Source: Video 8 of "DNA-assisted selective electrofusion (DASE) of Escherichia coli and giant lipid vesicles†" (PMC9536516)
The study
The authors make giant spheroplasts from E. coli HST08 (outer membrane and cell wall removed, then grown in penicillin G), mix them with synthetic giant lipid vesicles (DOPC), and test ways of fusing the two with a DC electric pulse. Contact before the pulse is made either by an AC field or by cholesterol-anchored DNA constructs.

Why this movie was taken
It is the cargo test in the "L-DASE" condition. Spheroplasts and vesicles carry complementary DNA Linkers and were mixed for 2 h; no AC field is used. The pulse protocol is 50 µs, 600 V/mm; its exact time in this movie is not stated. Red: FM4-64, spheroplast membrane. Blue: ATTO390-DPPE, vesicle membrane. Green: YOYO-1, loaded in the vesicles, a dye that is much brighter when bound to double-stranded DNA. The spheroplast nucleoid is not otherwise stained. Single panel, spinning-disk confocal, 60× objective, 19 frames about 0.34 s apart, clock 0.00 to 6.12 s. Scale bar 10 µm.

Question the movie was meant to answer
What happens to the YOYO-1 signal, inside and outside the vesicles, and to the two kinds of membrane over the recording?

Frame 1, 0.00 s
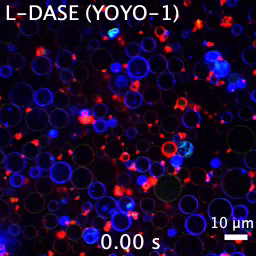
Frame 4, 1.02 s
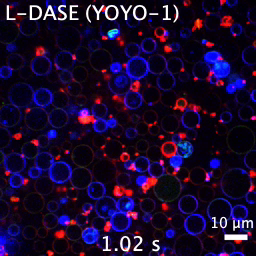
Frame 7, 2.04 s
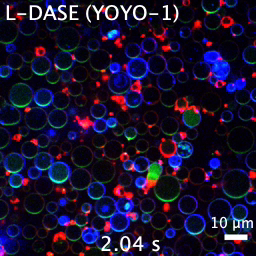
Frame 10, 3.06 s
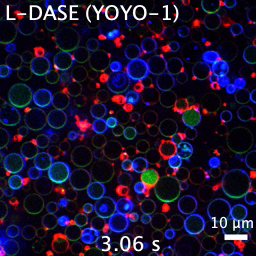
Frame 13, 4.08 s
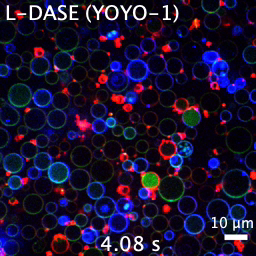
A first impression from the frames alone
Reacting contacts lie near the field axis; a clear side-by-side contact does not react. Seen: the YOYO-1 crescents mark one pole of many vesicles and so show the likely field axis. The bright hybrid's spheroplast sits at about the crescent pole, the filled vesicle's FM4-64 cluster sits at about the opposite pole, and the dark hybrid joins a vesicle to the spheroplast below it along that axis. The large ringed spheroplast touches its neighbour roughly at right angles to the axis, and that boundary survives. Established: the induced membrane voltage follows the cosine of the angle to the field, so it is near zero at the equator. Inference: without AC alignment, Linkers dock partners at random angles, and contact angle may set which docked pairs can fuse. This would cap the L-DASE yield and could explain many silent contacts. Only a few contacts can be scored here.

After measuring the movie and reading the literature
Fusing pairs near field axis: unproven angle rule
In this one movie all 3 clearest reacting vesicle-spheroplast pairs touch within 20 degrees of the electric field direction, but about 16 other vesicles with equally well-placed contacts stay silent and a second movie scored the same way shows no significant bias, so an effect of contact angle on fusion is possible but not shown.

The movie asks what a DC pulse does to spheroplasts held against dye-loaded vesicles by DNA Linkers. The first reader saw that reacting contacts lie along the field axis while a clear side-by-side contact does not react.

The tests that would establish an angle rule failed or could not be run. Over 71 contacts, angle does not correlate with lumen gain (rho -0.13, p 0.28) or with rim FM4-64 (rho -0.02, p 0.87). In the Z-DASE YOYO-1 movie 7 of 62 vesicles fill, with largest-contact tilts up to 79 degrees and no significant bias (p 0.34). A second pulse at 90 degrees needs a new experiment.

The observation itself largely holds. Green light rises between frames 6 and 7. In 112 vesicles the new membrane signal is strongest at the bottom and weak at the sides, and AC chains in the NSE movies are vertical, so the field is vertical here. That crescents are YOYO-1 leaving one pole and binding DNA is inference. All 3 of 3 verified reactions have a contact within 20 degrees: bright hybrid 19, filled vesicle 19, dark hybrid 4. In the dark hybrid the spheroplast is above the vesicle, not below. Only the dark hybrid gains FM4-64 on its far rim, so the filled vesicle is not proven fused. With looser thresholds 8 vesicles respond, at 4-44 degrees. None of 25 contacts beyond 60 degrees fills.

The negative example is weak. The ringed spheroplast's side contact at 86 degrees survives, but so does its contact at 27 degrees; a second ringed spheroplast keeps two contacts at 6-8 degrees separate. Sixteen vesicles with a main contact within 20 degrees stay silent. Permutation gives p 0.04-0.06 for three events and 0.012-0.019 for four; the events were picked first, so these are generous. Some vesicles with no detected contact also brighten.

Other L-DASE movies give one pair at 21 and one at about 64 degrees. The counterexamples have limits: Z-DASE crescents peak down-left, so its axis may be tilted, and Video 6's axis is assumed.

The physics is known: voltage goes as cos(theta), and the nearest opened paper models contacts across the field; AC alignment is standard. The source figures, including S7 for this event, show no angle analysis. A modest polar bias is about even odds. Angle as the cause, or as a cap on L-DASE yield, is untested.

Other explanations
(1) Small-sample coincidence; angle does not matter detectably: about 42%. For: 3-4 events picked before testing; null correlations; Z-DASE p 0.34. Against: main-movie p 0.012-0.06. (2) Contact angle is the gate that caps yield: about 5%. For: cosine law. Against: 16 silent vesicles at <20 deg; in Z-DASE 3 of 24 contacts at 60-90 deg have lumen gain >30, two of them on one vesicle sandwiched between red bodies at about 80 deg, which fills at frame 7 but is not proven fused; Video 6 pair at 64 deg. (3) Wrong axis in this movie: about 3%. Against: crescents and AC chains. Axis in other movies is less sure: Z-DASE crescents peak down-left (44.3) rather than down (34.9), so its tilts could be off by tens of degrees; Video 6 vesicles elongate horizontally after its pulse. Both weaken the counterexamples. (4) Crescent light leaking into lumen readings: cannot explain it alone; with radius >=4.5 px the bias stays at p 0.005-0.017, still with unverified responders included.

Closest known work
Nearest opened: PMC5967737 (passages), which states Um = 1.5 a E0 cos(theta) and models two touching cells with the contact region perpendicular to the field. Same: the physics. Different: simulation, one orientation, no tethered pairs. PMC4938614 (passages): simulated vesicle pairs aligned with the field; poration at poles or contact depends on conductivity; no tilted contacts. PMC4167692 (passages): cell-GUV electrofusion after AC alignment; angle not varied. PMC9536516 (source, opened): same data, no angle analysis found. Seen only as search openings: PMC9646573, PMC11164401, PMC11753653. What is left as new: only an angle count for DNA-docked pairs, from one L-DASE and one Z-DASE movie; no such count turned up in 7 searches, a limited search.

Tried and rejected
First ring detection (166 fits, many false) gave a weak axis, R 0.19; replaced by quality-filtered fits. A first contact test used post-pulse rings, missed the bright hybrid and gave rho 0.07, p 0.58; replaced by pre-pulse rings, which recover all three named events. That set still contains false rings, visible in its overlay. Candidate (72,51) rejected and (167,136) doubtful by eye. Shape as an axis marker was inconclusive in the two YOYO-1 movies: Z-DASE rings with width/height >1.2 go from 1 of 28 to 11 of 29 at frame 7, but the median is 1.0.

